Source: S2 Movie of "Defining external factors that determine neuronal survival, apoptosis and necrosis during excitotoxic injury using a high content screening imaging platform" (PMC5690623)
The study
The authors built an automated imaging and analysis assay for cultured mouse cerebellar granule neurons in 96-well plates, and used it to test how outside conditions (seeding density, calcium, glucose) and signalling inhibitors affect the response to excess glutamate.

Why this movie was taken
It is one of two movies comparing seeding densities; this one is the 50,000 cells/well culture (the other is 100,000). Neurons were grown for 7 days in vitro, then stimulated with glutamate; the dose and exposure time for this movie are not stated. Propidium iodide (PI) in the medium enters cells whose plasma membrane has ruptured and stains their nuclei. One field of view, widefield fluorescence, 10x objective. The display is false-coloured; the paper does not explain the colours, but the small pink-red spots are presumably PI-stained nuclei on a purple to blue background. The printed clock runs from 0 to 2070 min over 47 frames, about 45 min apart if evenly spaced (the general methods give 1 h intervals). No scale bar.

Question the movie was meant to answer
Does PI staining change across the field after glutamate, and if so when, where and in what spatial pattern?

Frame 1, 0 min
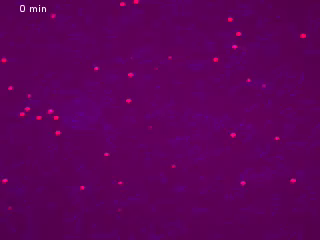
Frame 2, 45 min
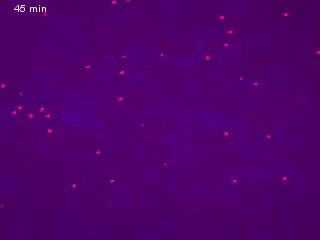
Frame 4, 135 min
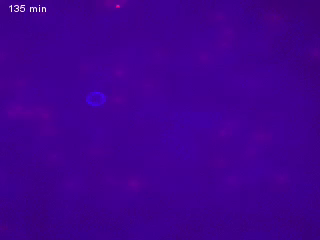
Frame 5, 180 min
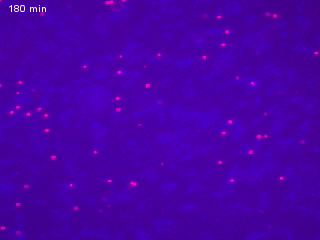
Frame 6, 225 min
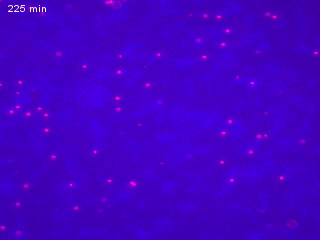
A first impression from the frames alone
Death stays sparse and scattered here, whereas the companion culture at twice the density dies in a sweep. Seen here: stained sites rise from about 35 to about 165 over 2070 min, and onset time has no relation to position. From the companion analysis recorded in the summary: about 40 to over 1,300, with the half-way time sweeping across the field from about 420 to 600 min. The rise in stained nuclei is far more than twofold greater, so doubling the cell number alone does not account for it. Inference: there may be a density threshold below which released glutamate, potassium or synaptic coupling cannot propagate injury. Sparse cells also have more medium and glucose each, which could protect without any spreading signal, and the sweep could reflect a gradient in the well.

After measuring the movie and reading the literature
Sparse neurons die singly; crowded ones in waves
In one field of neurons seeded at 50,000 per well, scattered cells die slowly with no detectable spatial order, while one field seeded at double that density dies far more completely in a slow sweep; the authors already report this contrast.

The observation holds for one field at each density. Here, at 50,000 neurons per well, PI-stained sites climb from 36 to 151 at one threshold (45 to 191 at a looser one) over 2070 min, using 37 of 47 frames in focus. Among 138 new sites, onset is not significantly related to position (R2 0.03, p about 0.14), and neighbours do not die closer in time than chance. In the companion at 100,000 per well the same tests find a sweep: 1,159 new sites, R2 0.17, median onset moving from 420 to 660 min across the field, and about 1,400 stained sites at the end. Subsampling it to 138 sites keeps the gradient, and spot sizes are similar.

Some results weaken the contrast. Deaths here are spread over a day and a half, so a sweep lag of 180-300 min would be missed more than 80% of the time, and a curved surface fits at p=0.07. The firm statement is that no mass burst occurs: at most 10 new sites per 45 min step between in-focus frames, after the starting sites.

I first read the early deaths in both fields as one background scaling with cell number. The data do not support that. Raw early counts differ 1.2-1.9-fold, but deaths gained since the first frame differ 2.5-3.7-fold, and in the dense field the early-stained sites already lie toward the side where the sweep starts. The sweep and the early phase may not be separate.

What makes the dense field sweep is untested. The paper reports such death only at 100,000 per well, with or without glutamate, and necrotic. Yet it also reports none in another experiment at 100,000, and necrosis is raised at 25,000 as well. High density looks permissive, not sufficient, and no threshold can be drawn from two fields with unstated doses. An apparent speed of 2.4-3.5 um/min is of the same order as ferroptotic waves, but a nutrient or stress gradient across the well would look the same. Replicate wells, total nuclear counts and blockers are needed.

The finding is already published: S2 Fig plots this contrast and states that no wave progressed in the 50,000 field, and the Discussion offers glutamate release as the reason. Figs 1-6 and S1-S2 were viewed. What is added is measurement, not new biology.

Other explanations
1. Well-level gradient or depletion of shared medium (glucose, oxygen, waste, edge). For: the front enters from one side and is diffuse (R2 0.17); early deaths already lean to that side; low glucose raises necrosis at 100,000/well (Fig 5). Against: no coordinated death was reported in that same experiment. About 0.3. Untested.
2. Glutamate released by dense neurons (authors' suggestion). For: they cite higher release at high density. Against: wells are washed into Mg2+ buffer to block receptors. The wave's occurrence in untreated wells argues against the applied dose, not against endogenous glutamate. About 0.2. Untested.
3. Ferroptosis-like trigger wave. For: 2.4-3.5 um/min against a published 5.5; reported as necrotic. Against: no iron, lipid or inhibitor data; high confluence can cause ferroptosis resistance. About 0.1.
4. Different dose or well-to-well variability. For: dose unstated for both movies; 100,000/well outcomes vary widely in Fig 3 and 25,000/well also has raised necrosis; 50,000/well viability also varies widely in Fig 4. About 0.4 as a contributor.
5. Imaging artefact. Blurred frames removed, spot sizes similar, several thresholds agree. Under 0.03.
6. Twice as many cells alone: not enough for a 7.5-9.4-fold final difference.

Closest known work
PMC5690623 (opened, the source and nearest): same movies, same contrast, same suggested cause. Left as new: per-cell onset tests, an approximate front speed and a power limit; no new biology.
PMC11639682 (opened, passages): ferroptotic trigger waves, about 5.5 um/min, in human epithelial cells. Same: slow long-range spreading death. Differs: cell type, known ROS mechanism, and high density gave resistance in A549 and U-2 OS.
PMC11947162 (opened, passages): ferroptosis spreads by membrane contact in HeLa and depends on distance and density, but 100% confluence is insensitive. Differs: not neurons; contact mechanism shown.
PMC9259542 (not opened, search text only): spreading depolarization in ischaemic grey matter; different tissue.

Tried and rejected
Early deaths scaling with cell number: rejected as a claim; net gain ratio 2.5-3.7 at 180-240 min and 3.5-5.0 at 300-315 min, depending on threshold. Early companion deaths being position-free: not supported; onset time among them shows no plane trend up to 300 min (p=0.13), but their placement is biased to the starting side. Magnification difference: rejected. Focus loss: blurred frames removed. Hidden sweep or clustering here: none significant, with quadratic p=0.07 and low power for short lags. A late wave beginning here: 57 sites appear after 1500 min without significant clustering (p 0.11) and no directional onset trend after 1000 min (R2 0.012); 23 of them first appear at 2070 min after a focus gap, so their onset is uncertain. Neighbour synchrony in the companion beyond a smooth gradient is small (ratio 0.954). Searches found no earlier report of wave-like death in neuronal cultures apart from the source.

